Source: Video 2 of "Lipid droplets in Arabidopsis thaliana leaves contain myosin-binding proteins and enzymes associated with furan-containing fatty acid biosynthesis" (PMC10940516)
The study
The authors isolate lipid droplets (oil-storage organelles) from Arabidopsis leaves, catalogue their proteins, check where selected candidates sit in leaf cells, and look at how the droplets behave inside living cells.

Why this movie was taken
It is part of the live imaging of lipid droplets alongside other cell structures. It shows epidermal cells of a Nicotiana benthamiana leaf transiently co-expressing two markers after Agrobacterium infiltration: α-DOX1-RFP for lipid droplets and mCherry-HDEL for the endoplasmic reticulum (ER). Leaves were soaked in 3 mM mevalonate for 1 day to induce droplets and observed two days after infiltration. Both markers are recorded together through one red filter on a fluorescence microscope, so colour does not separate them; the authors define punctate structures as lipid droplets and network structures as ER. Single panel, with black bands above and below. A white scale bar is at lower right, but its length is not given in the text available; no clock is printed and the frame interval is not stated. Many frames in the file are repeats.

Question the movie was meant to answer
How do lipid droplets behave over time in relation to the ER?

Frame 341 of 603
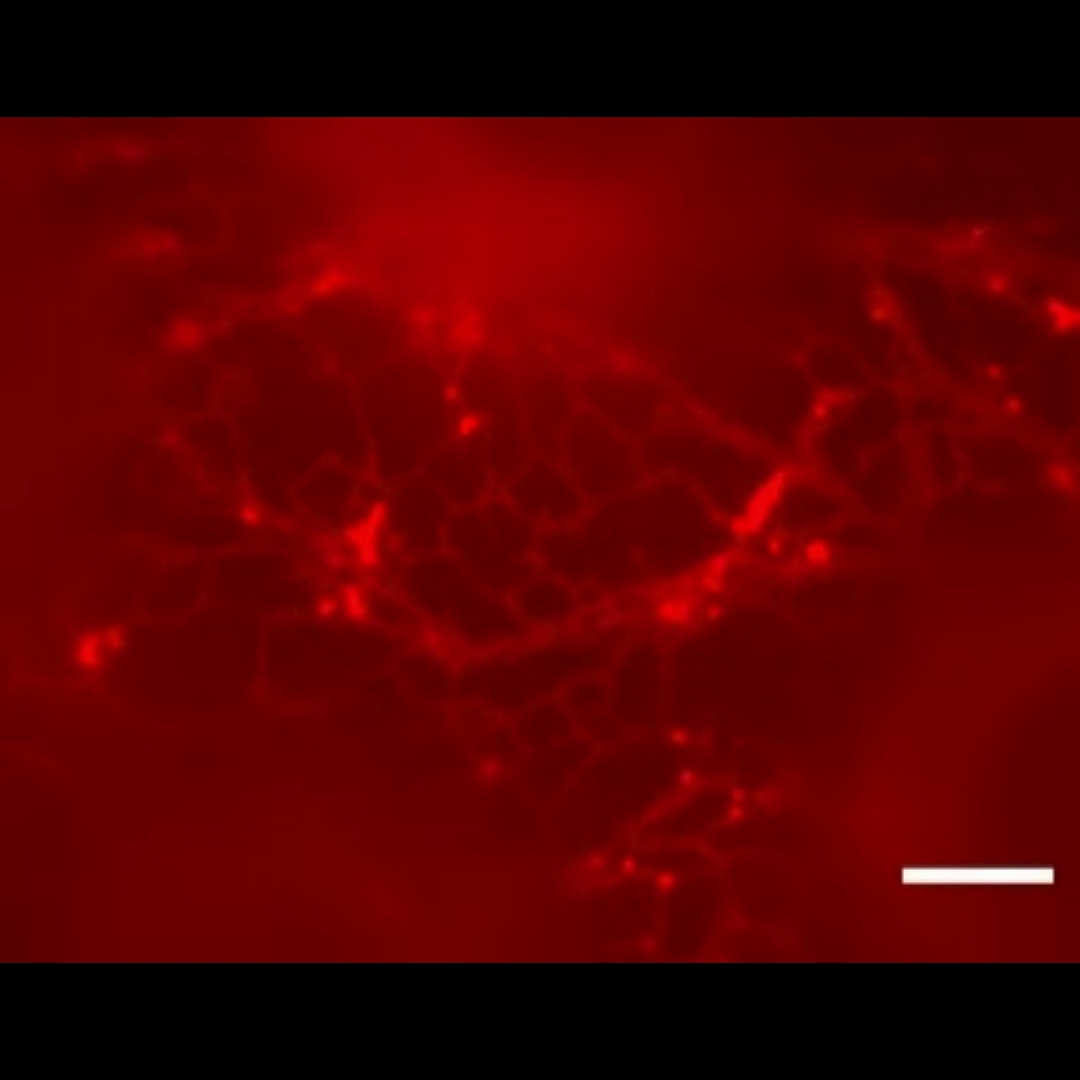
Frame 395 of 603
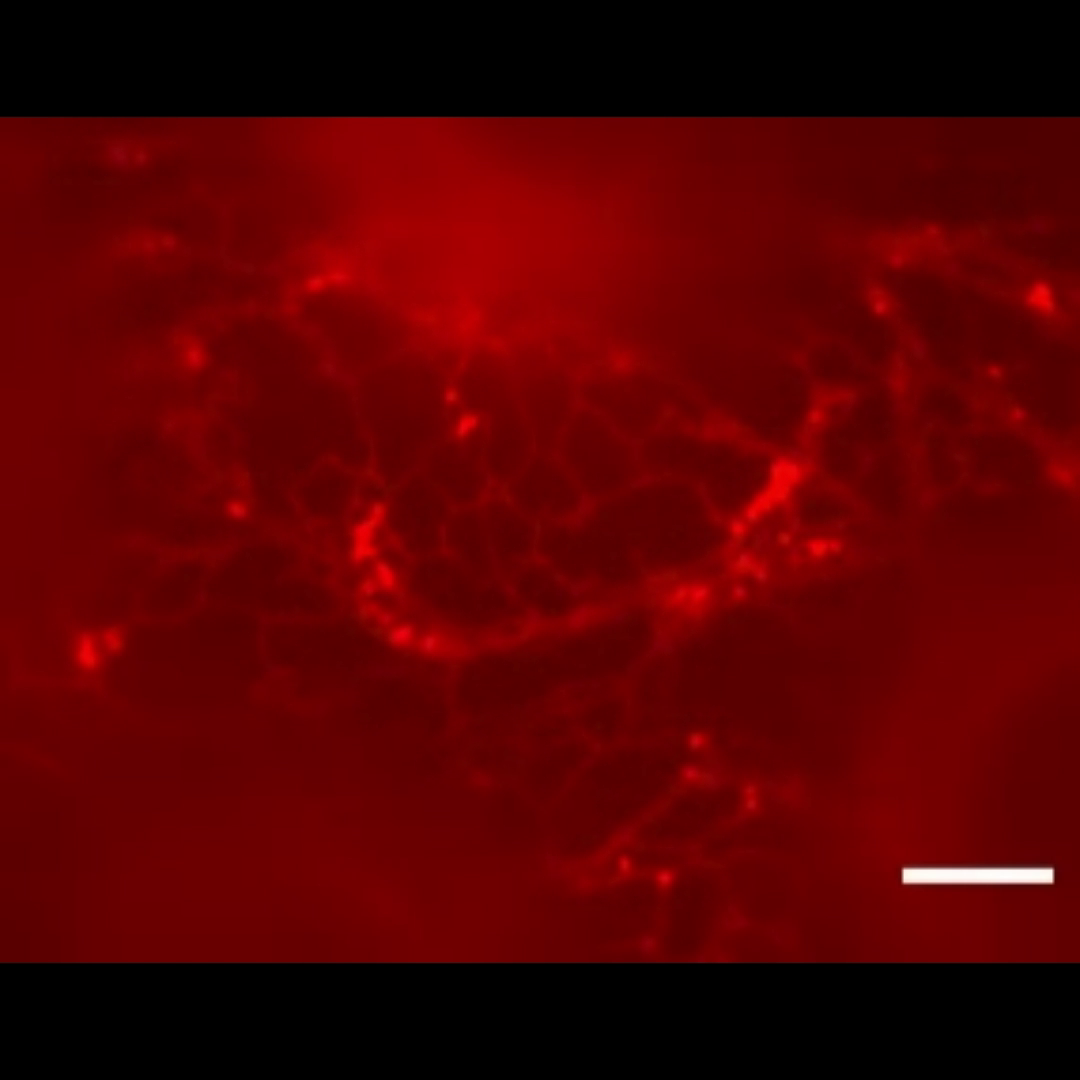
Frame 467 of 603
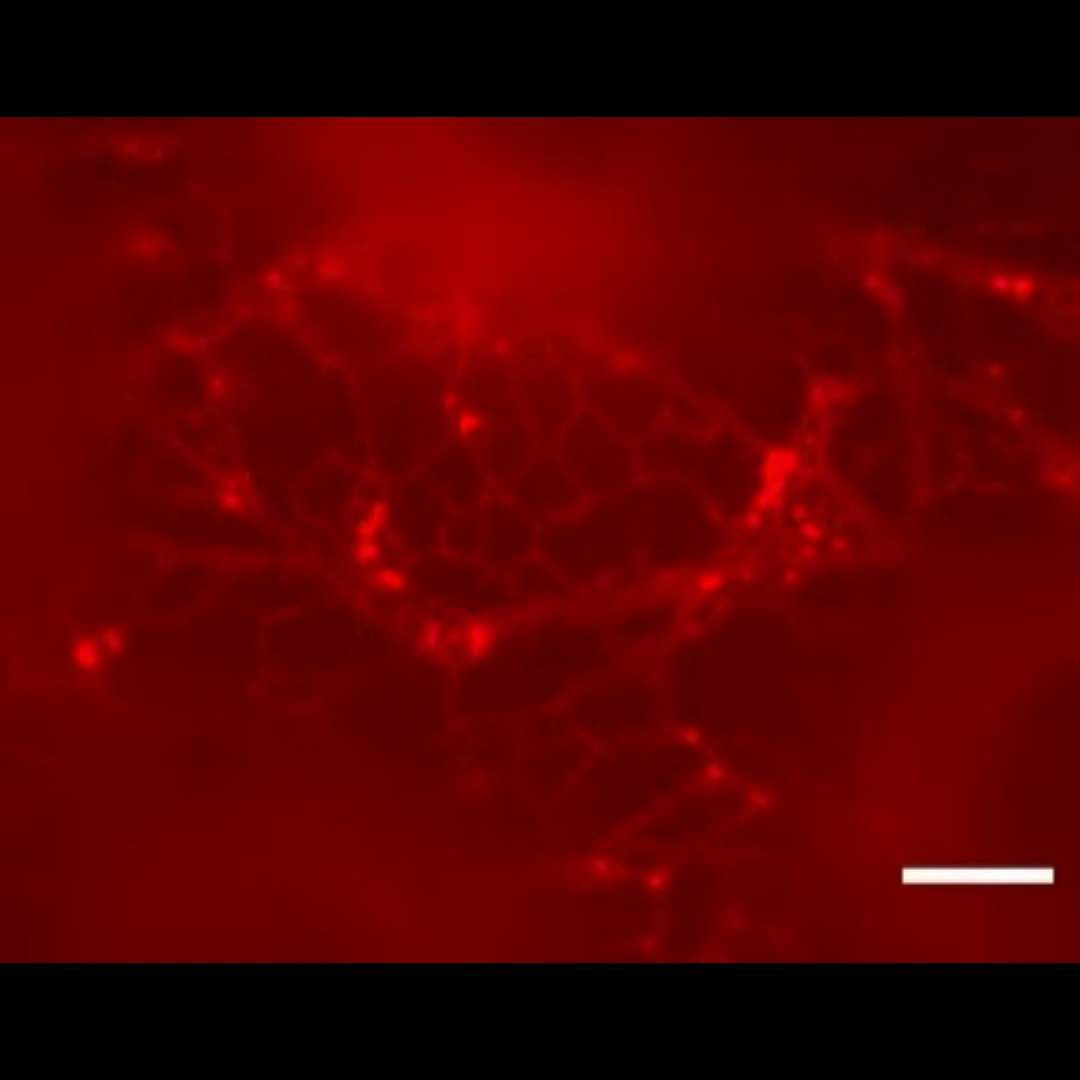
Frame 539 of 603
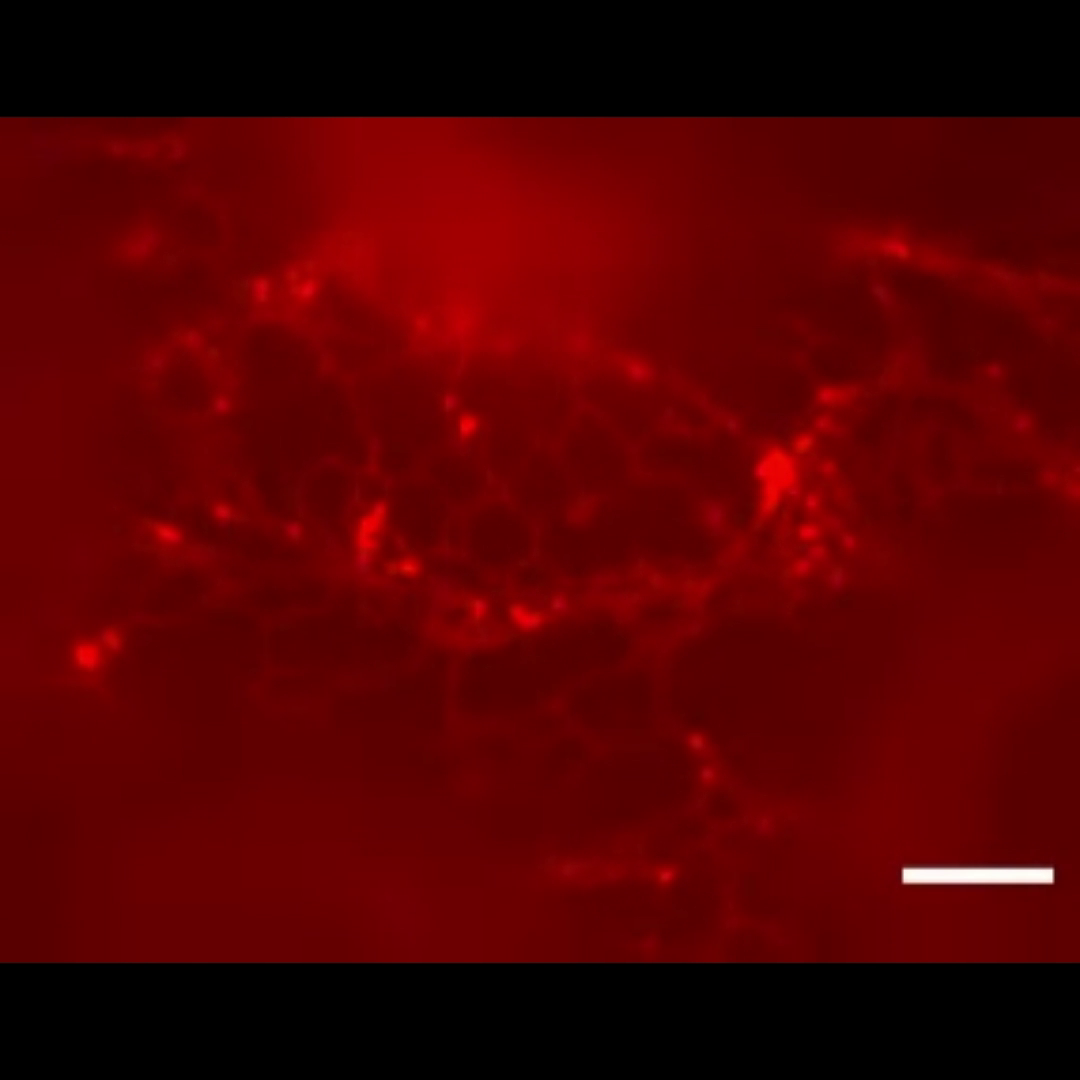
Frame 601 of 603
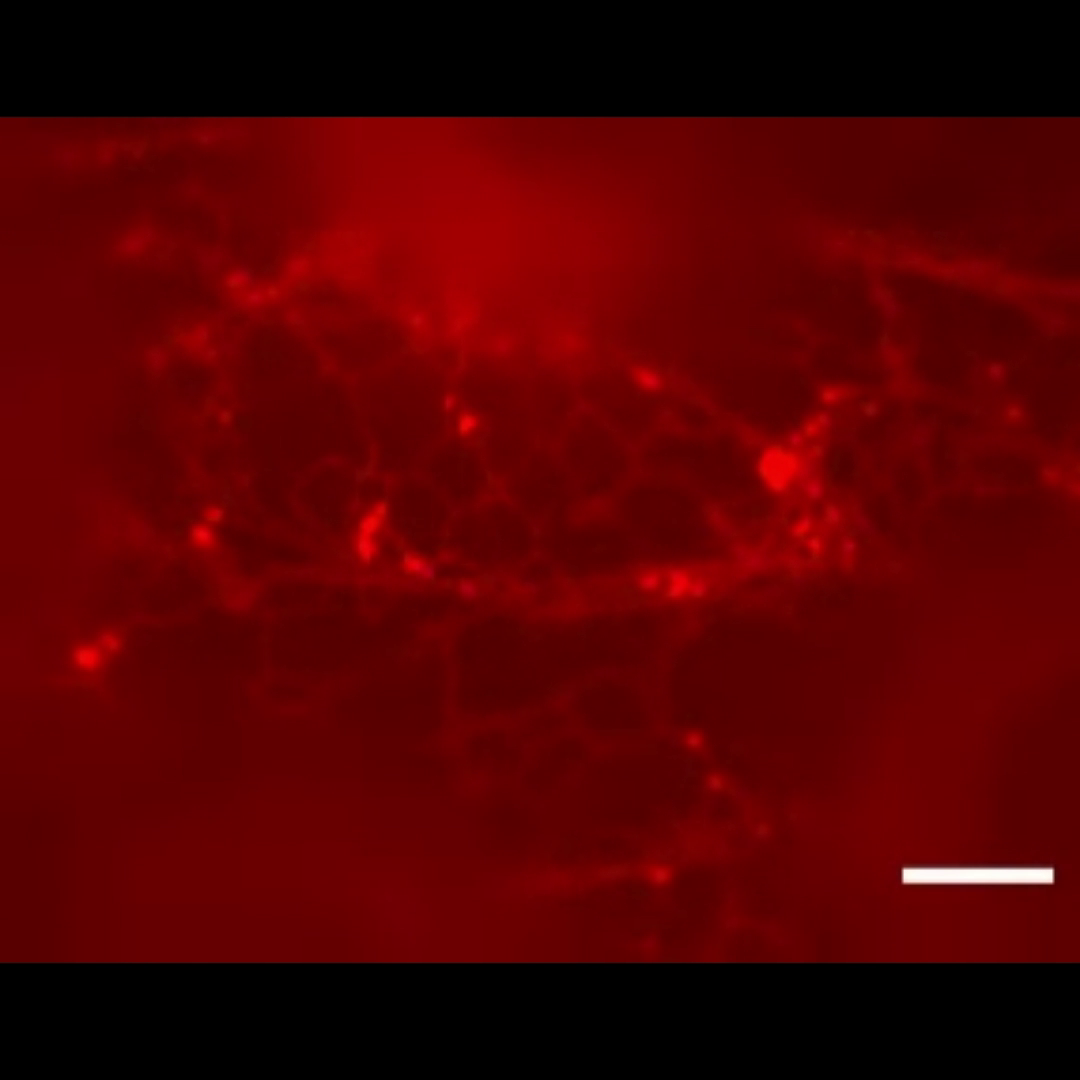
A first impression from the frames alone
An irregular cluster becomes a rod and then a smooth, round, persistent body while other clusters keep unpacking. Other clusters in this cell repeatedly resolve into puncta. This core goes from lobed, to a rod lying along a strand, to a compact round body by about 515, and stays round to 601 with separate puncta around it. Rounding after elongation is what a body with surface tension would do, so droplet coalescence is possible. Tight packing, a dense ER whorl caused by marker overexpression, or crosslinking by the fluorescent tag would look the same. Saturation and blur could hide internal structure.

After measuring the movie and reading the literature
Bright droplet clump rounds up; fusion not shown
One bright clump in a leaf cell changes from a rod to a roughly round blob for the last two seconds or so, but the picture is too overexposed to see inside it, and one neighbouring clump that looked just as round later opened up again.

Lipid droplets in this leaf cell move with the ER and gather in bright clumps. The first reader saw the largest clump become a rod and then a smooth round body, and raised droplet fusion as a possibility.

The deciding tests cannot be made here. Between 86 and 96% of the core interior is clipped in the five frames checked, as rod and as round body, so smoothness and integrated intensity say nothing. Both markers share one filter, so lipid and ER cannot be separated.

What is seen is one core in one cell. It is a rod at 329-353, aspect ratio 3.7-4.0 with touching beads included and 3.0-3.4 at 367-373 with less attached, and compact at 551-599, aspect ratio 1.03-1.23. It is not round by 515; it falls below 1.3 at 545, and 515 carries a global image jump. The compact outline has changing corners, with radius variation of 0.05-0.11 against 0.013 for a blurred clipped disc. The core was also compact at 419-451 and elongated again at 491-493. The round state lasts about two seconds, if Fig. 4B's labels are matched correctly to the movie.

One neighbouring clump was measured. Lobed at 289-307, it looks round at 331-337 with radius variation of 0.05-0.06, then opens into a doublet, with several puncta in its place by 431. So a round look in this movie can be temporary. This is one of one, at half the area and a lower threshold; a bright remnant persists at 443-449, and some puncta may have come from outside.

The core exchanged pieces earlier. During the round phase its area falls from 1258 to 1084 pixels and a punctum appears beside it, but that punctum was not tracked. Against my reading, rounding after 529 is nearly steady, the tail is taken in, and area at 545-583 stays within 1171-1290 pixels, as a cohesive body would also do.

I judge a tight droplet clump at an ER junction about 72% likely, mainly ER 17%, coalescence 8% and artefact alone 3%. Fig. S2 shows bright angular ER patches without matching droplets. Large alpha-DOX1-RFP bodies occur in the paper's stills. Pulling by strands is inferred, not measured.

The paper reports only movement with the ER and pausing, and Fig. 4B ends before the rod stage. Droplet clusters that dissociate and reassociate, and sometimes fuse, are known in human cells (PMC5380971). What is left is a small, ambiguous example.

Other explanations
1. Mainly bright ER (sheet, knot or whorl) at a node with some droplets, about 17%. For: one shared filter; Fig. S2 shows angular bright ER patches without matching droplet signal. Against: punctate objects join and leave earlier.
2. Coalescence or another cohesive liquid-like body, about 8%. For: nearly steady rounding after 529, tail taken in, steady area at 545-583; large alpha-DOX1-RFP bodies, some round, in stills of S1 and S5. Against: corners and changing outline over about 2 s; a bulge at 583-597, area falling from 1258 to 1084, and a punctum beside it at 599-603, though the punctum was not tracked and could have come along the strand. Ellipsoid volume rises from 14-20k to 25-35k px3, but clipping, threshold and added material make this no test.
3. Focus or codec artefact alone, about 3%. The jump affects 515; the change spans many updates with sharp neighbouring puncta.
Tag-induced clumping is a possible cause under any of these; not testable here.

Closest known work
Nearest opened: PMC5380971 (passages): lipid droplets in human cells cluster, dissociate and reassociate, and immotile clustered droplets can fuse. Same: clumps that gather and disperse. Differs: human cells, resolved droplets, non-muscle myosin II. What remains new is only a brief example of a clump rounding at an ER junction in a leaf cell, with its contents unknown.
PMC8335594 (passages): states that oleosin prevents coalescence of plant lipid bodies; no rounding clump in those passages. PMC10346980 (opened, no match for cluster/fusion/aggregat; abstract): actomyosin-dependent droplet movement in pollen tubes.
Not opened, abstract or opening only: PMC4591342, PMC7094074.
Seven searches found no report of this exact change; passages, not whole papers, were read.

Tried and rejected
Integrated intensity: uninterpretable, core clipped; aperture sums swing from about 170k to 309k. Ellipsoid volume: depends on threshold and touching beads. Peak counting: fails its own control, mostly one peak while the neighbour is visibly a doublet, so no count inside the core is claimed. Aspect ratio 3.74 at 457 as "reopening": withdrawn, mainly a touching bead. Area steps at 377-379, 413-415, 455-457 and 487-491: show regions touching or separating at threshold, not proven exchange. Absolute size: movie bar is 148 px, length unstated, and a rough comparison with Fig. 4B did not agree with 10 um; no size is claimed. Movie S1 blob count: bleached and filament-contaminated. Not run: neighbour and core at one matched threshold; tracking of the punctum at 599-603.

